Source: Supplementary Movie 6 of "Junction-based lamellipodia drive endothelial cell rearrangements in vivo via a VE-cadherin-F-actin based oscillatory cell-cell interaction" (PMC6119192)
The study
The authors film living zebrafish embryos to ask how endothelial cells move and change shape within forming blood vessels while staying attached to each other. They follow F-actin and junctional proteins at cell-cell junctions, mainly while the dorsal longitudinal anastomotic vessel (DLAV) forms by the joining of neighbouring sprouts.

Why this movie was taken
It is one of a set of two-colour movies comparing F-actin with another junctional component in the same junction. The embryo is an untreated transgenic, about 32 h post fertilization, anaesthetised and mounted in agarose, and the view is a close-up of a junction in the DLAV. Endothelial cells express mRuby2-UCHD (red, labels F-actin) and EGFP-ZO1 (green, labels the junctional protein ZO1). Single merged panel, confocal stacks shown as projections, one every 12 s; the printed clock (min:s) runs from 00:00 to 06:24. Scale bar 1 µm. Any arrows were added by the authors.

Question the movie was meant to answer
How are F-actin and ZO1 distributed relative to each other at an endothelial junction, and does either distribution change over time?

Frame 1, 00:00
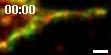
Two endothelial cells of the forming DLAV adhere along this junction while probably still sliding over one another, as cells from neighbouring sprouts do when they join into one vessel. In such contacts, VE-cadherin holds the membranes together. Inside each cell, the scaffold ZO1 gathers at the junction and can bind actin directly, while catenins link cadherin to the same cytoskeleton. Actin can brace the contact, pull on it through myosin, or polymerise and push membrane past it. UCHD reports filamentous actin and EGFP-ZO1 marks the established junction, so any separation between them would suggest actin working ahead of or beside the adhesion rather than simply lining it.

At the start, the cells share a continuous but unevenly built junction, several micrometres long. ZO1 dominates a thickened, patchy stretch of the bent part, with F-actin skewed toward its cell-body flank. Further along, F-actin dominates a short segment, and the two overlap in the thin part and at its far tip. Diffuse F-actin on one side probably belongs to cell cortex, while the other side is nearly unlabelled. Offsets this small approach the resolution limit, and one frame cannot tell a protrusion from a stable cable; movement of F-actin relative to ZO1 will be the test.

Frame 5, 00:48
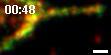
Actin and its ZO1 scaffold are building up together at the bend, so the cells are probably reinforcing the contact there. Between 00:00 and 00:36 F-actin at the bend rises by nearly 80% and ZO1 by about 70%, and both are still high at 00:48. On the thick stretch beside it, total ZO1 changes little, while F-actin comes to line the cell-body flank by 00:48, peaking only about a tenth of a micrometre from the ZO1. New filaments may assemble by branched polymerisation, or cortical actin may be gathered and bundled by myosin; without a marker for either the movie cannot decide. Because ZO1 rises too, local reinforcement or bunching of the whole junction fits better than actin acting alone. F-actin has not yet advanced into a separate front, so this is enrichment, not demonstrated protrusion.

In the thin part, the cells stay joined while the labels turn over at different rates. The F-actin pattern bears almost no resemblance from one frame to the next, so the F-actin-rich segment noted at the start was transient, not a stable cable. Much of the ZO1 pattern carries over, as expected for the more stable scaffold. ZO1 ends up at the far tip with F-actin just behind, but this order is recent and may be fluctuation.

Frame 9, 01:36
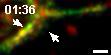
The cell edge at the bend now appears to be sending a thin, actin-containing sheet past its established junction, probably the start of a lamellipodium that would carry membrane over the neighbouring cell. The build-up at the bend disperses first: after 01:00 F-actin there falls by more than half and ZO1 by nearly half, and F-actin fades from the cell-body flank. By 01:24 F-actin appears on the opposite, previously unlabelled side, with dimmer ZO1 just inside it, and by 01:36 the two form a dim band a little over half a micrometre beyond the ZO1-rich stretch, between the authors' arrows. Each label in the band has about a quarter of its brightness at the junction, so ZO1 follows F-actin outward within about one frame, though it is still too faint to call a new junction. Most ZO1 stays in the thick stretch, so the old adhesion remains in place while actin extends. Branched polymerisation is a likely driver, but a slight tilt of the junction could give a similar offset, so the band must persist or advance.

The earlier enrichment at the bend was therefore transient. The thin part stays continuous while its actin keeps reshuffling, leaving a mid-segment mostly ZO1 by 01:36.

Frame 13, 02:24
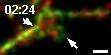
The cell edge at the bend is now extending a junction-anchored lamellipodium, and ZO1 is collecting at its front while the original junction stays behind. The front jumps forward by 01:48, barely advances by 02:00, then moves on, ending almost 2 µm from the old junction at 02:24. The gap has more than doubled while the ZO1-rich old junction persists, so junction tilt is now an unlikely explanation. F-actin fills the space between as shifting patches, consistent with rapid branched assembly and turnover pushing the membrane over the neighbour.

The trace of ZO1 noted earlier was meaningful: faint ZO1 marks the front from 01:48 and forms a curved rim at 02:24, with F-actin concentrated behind it. The cells are probably starting a second adhesion there, giving the protrusion a new foothold before the old one is released, although ZO1 alone cannot prove cadherin contact. The thin part remains joined, its actin still fluctuating.

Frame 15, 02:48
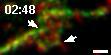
The lamellipodium is now spreading sideways along the old junction more than it is moving forward, and ZO1 is outlining more of its edge. By 02:36 faint ZO1 patches extend from the front along the flank, and by 02:48 they form a broken, partly F-actin-overlapping rim around actin patches that change shape every frame. The original junction still carries ZO1, so the two cells probably now share two lines of contact with a sheet of overlapping membrane between them. Persistence of this double arrangement makes a random ZO1 fluctuation less likely, though the rim is weak and incomplete.

Small F-actin patches also appear just outside the rim at 02:36 and 02:48. The order seen at 02:24, ZO1 ahead of actin, is therefore not fixed: actin may be probing beyond the new adhesion while ZO1 follows, but these patches are dim and brief. The old junction shows no clear retreat, and the thin part stays joined.

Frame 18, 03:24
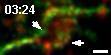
The two cells have closed a second ZO1-lined contact around the lamellipodium, and the original contact is thinning without opening. At 03:00 the previously broken rim is almost continuous, joining the old junction on both sides of the bend and enclosing an F-actin-rich sheet. This is the clearest double junction so far. The front then moves roughly 0.4 µm further by 03:24, ending more than 2 µm from the old contact. It advances in pieces: a patch carrying both labels appears ahead of the rim at 03:12, next to the thin part, and the sheet has widened to include it at 03:24, when the rim is patchier and overlaps more with F-actin.

The old contact changes next. At 03:12 a ZO1 patch at the elbow looks detached from the arm above it, and by 03:24 ZO1 in the upper arm has dimmed by nearly a third. Weak ZO1 still links the arms, however, and its lowest point is about half the brightness of the rest of the line, as it already was at 03:00. The adhesion is therefore being thinned or stretched, and release is not shown; part of the elbow could also have left focus. The lower arm points toward the rim's base, where F-actin forms a bright spot at 03:24. Actomyosin could be pulling there, but myosin is unlabelled and the spot is one frame old. Elsewhere, the junction holds.

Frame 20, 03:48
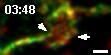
The original contact is now moving toward the lamellipodium while the front stalls. Its upper arm and elbow shift about 0.3 µm forward between 03:24 and 03:48, and the lower arm reaches toward the sheet with them. ZO1 along the upper arm is at its dimmest here, close to 60% of its 03:00 level, yet it stays continuous. The cells therefore seem to be sliding or rebuilding a thinned adhesion forward rather than breaking it.

The new contact persists as a patchy rim of ZO1 and F-actin around the sheet. A thin ZO1- and F-actin-containing spike reaches ahead at 03:36 and is gone by 03:48, leaving the front about where it was at 03:24, so the cell is probably probing before it commits. The two contacts are farthest apart around 03:12 to 03:36, at roughly 2.3 µm, and only about 1.8 µm apart by 03:48. Where the rim meets the thin part, both signals become concentrated, perhaps as a reinforced anchor. The bright F-actin spot at the rim's base drops to about half by 03:36, which weakens the idea of sustained actomyosin pulling there.

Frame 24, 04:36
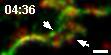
The cells are carrying the original contact forward toward the lamellipodium's foothold. The rear ZO1 line moves about half a micrometre in the 24 s up to 04:12, the quickest stretch so far, then slows. It also brightens by about a third: at 04:00 a clear ZO1 line already runs from the upper arm down the back of the sheet to the lower arm, and at 04:36 this line still holds, about 0.6 µm ahead of its 03:48 position. ZO1 is thus being drawn together or rebuilt on the moving contact.

F-actin packs the narrowing space between the contacts from 04:00 to 04:24, during and just after the fast movement, then breaks into patches by 04:36. It also leaves the rear line itself, where its ratio to ZO1 falls by nearly half at 04:36 while the lower arm keeps its F-actin. Contraction pulling the rear contact in, followed by actin disassembly, would fit this, but so would ordinary turnover. The front becomes discontinuous: one ZO1- and actin-containing finger reaches ahead by 04:36 while the lower rim fragments, so the two contacts have not merged and the gap reopens slightly. The anchor at the thin part holds.

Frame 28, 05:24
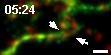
The two contacts are being brought together from both sides, with the rear one creeping up and the front finger withdrawing. At 04:48 and 05:00 the rear contact is a thin, almost actin-free ZO1 line behind a front finger that carries both labels, and it hardly moves. By 05:00 the lower arm's ZO1 strengthens and points toward the front. The upper arm curves the same way by 05:12, and by 05:24 the lower arm runs almost continuously into the mixed ZO1 and F-actin rim.

The front gains no lasting ground: fingers reach out from 04:48 to 05:12, but by 05:24 only separate F-actin spots lie ahead and the ZO1-marked edge has fallen back by about 0.4 µm. The rear line advances about 0.3 µm over the same interval, so in this stretch retraction closes the gap at least as much as catch-up does. F-actin returns to the rear line at 05:12 and matches its ZO1 by 05:24, with patches remaining between the lines. Actomyosin could therefore be drawing them together, though ZO1 reassembly closer to the front would look similar. The upper side is still tangled, so fusion looks incomplete.

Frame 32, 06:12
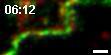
The two endothelial cells have now almost reduced their double contact to one junction, and the last step is mainly withdrawal of the front. At 05:36 and 05:48 the original contact is again a distinct ZO1 line from upper to lower arm, about half a micrometre behind a shrunken front patch, so fusion had not finished at 05:24. This line now carries F-actin in about the same proportion to ZO1 as the lower arm does, although the front patch is richer in actin at 05:48. By 06:00 the lower arm's ZO1 runs into the front rim, and two lines carrying both labels enclose a small loop. By 06:12 the loop is gone and ZO1 forms a sharp, continuous corner.

The corner sits at the last position of the rear line, which makes no net advance here, while the front edge draws back by about 0.4 µm between 05:48 and 06:12. The front contact may have been pulled into the rear one or lost; in cultured endothelial cells, cadherin plaques formed under such protrusions cluster and join the junction as the lamellipodium retracts (PMC5738342). A strip of F-actin with weaker ZO1 remains about 0.4 µm outside the corner, so withdrawal is incomplete. F-actin along the cell-body flank of the lower arm, clearest at 06:12, could be contractile, but myosin is unlabelled. Since the rear contact has advanced overall, repeated cycles like this would let the cells slide over each other while staying attached.

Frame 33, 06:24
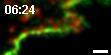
The bend appears to be protruding again just as its double contact had nearly collapsed, so the sharp corner at 06:12 was not a lasting endpoint. F-actin expands from the remnant outside that corner into a patch centred half to three-quarters of a micrometre ahead. ZO1 is already in this sheet, about as bright as in what remains of the upper arm, and a fainter ZO1 trace lies outside the F-actin, more than a micrometre beyond the old corner. Rapid actin assembly could be starting a second lamellipodium, or the first may never have fully withdrawn. The old contact has not moved, but its upper arm is weaker and uneven while the lower arm stays continuous, so it is probably being remodelled again, although loss of focus could also thin it. F-actin along the lower arm's cell-body flank is about half again as bright as at 06:12 but patchy, so it is neither a clear cable nor fading.

This is the last frame, so a second cycle remains unproven. Across the movie, ZO1 marked the more persistent contact and, early in the protrusion, its outer edge, while F-actin filled and rapidly remodelled the sheet between them.

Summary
Endothelial cells in the forming DLAV must shift past one another without letting go. Here they probably do so by protruding from the junction, re-adhering ahead and bringing the old contact forward. At 00:00 one uneven junction carries both labels. F-actin and ZO1 build up together at the bend (00:24–00:48) and disperse, then a small F-actin-containing lamellipodium extends beyond the old contact (01:24–01:36). By 02:24 the front lies almost 2 µm ahead, with faint ZO1 at its edge; at 03:00 an almost continuous ZO1 rim joins the old junction on both sides, so the cells appear to hold two contacts, at most about 2.3 µm apart (03:12–03:36). The front then makes little lasting headway, while the rear contact moves forward without breaking, fastest from 03:48 to 04:12, covering about 1.7 µm between 03:00 and 05:48, some of which may be drift. The front mainly withdraws over the last stretch, and by 06:12 one sharp corner remains, with a weaker strip outside it. At 06:24 F-actin and ZO1 expand there again, so the endpoint was not stable. The thin part stayed joined while in view. Branched actin assembly and myosin pulling are plausible drivers, but neither was labelled.

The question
F-actin and ZO1 overlap along much of the junction, but separate where it protrudes. ZO1 marks the persistent contact, while F-actin forms a fast-changing sheet ahead of it (01:36–02:24). ZO1 also outlines the front, giving a double junction with F-actin between the lines (clearest at 03:00). The gap closes first by rear advance (03:36–04:12), then by both rear advance and front retraction (04:36–05:24), and last by front withdrawal (05:48–06:12). Both distributions therefore change, F-actin faster: along the thin part its pattern is almost unrelated between early frames, while ZO1's partly persists. The movie answers this clearly for this one event, but only partly for junctions in general: there is one complete protrusion, near the resolution limit, with weak front signal.

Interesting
First, ZO1 reaches the front almost with the F-actin: dim ZO1 is there at 01:24, the two match by 01:36, and ZO1 lies outermost at 02:24 and again in the new sheet at 06:24. ZO1 may help found the new contact rather than mature it. In the authors' ZO1 and VE-cadherin movie, cadherin fills patches beside a ZO1 line, so the sheet between the lines may be adhesive too. Confidence is moderate; imaging VE-cadherin with ZO1 at this speed, and protrusions in *zo1* mutants, would test it.

Second, the rear contact moves fastest (about half a micrometre in 24 s to 04:12) while it carries F-actin and the sheet ahead is filling with it. It nearly stops at 04:36–05:00, when F-actin leaves that line but not the lower arm, so bleaching is not the reason. F-actin returns by 05:24. This fits actin-dependent pulling of the old contact, though not necessarily by a cable. Confidence is low, from one event; a myosin reporter, acute myosin inhibition and ZO1 photoconversion would separate pulling from reassembly.

Third, the sheet expands again at the same bend at 06:24, while the thin part makes no comparable sheet. Bends may be repeated protrusion sites, perhaps through local tension or Rac activity; in cultured endothelial cells similar junctional lamellipodia depend on Arp2/3 and Rac and form where VE-cadherin is sparse (PMC5738342). Confidence is low, with no complete second cycle; longer movies with a Rac sensor, Arp2/3 inhibition and laser cuts would test it.

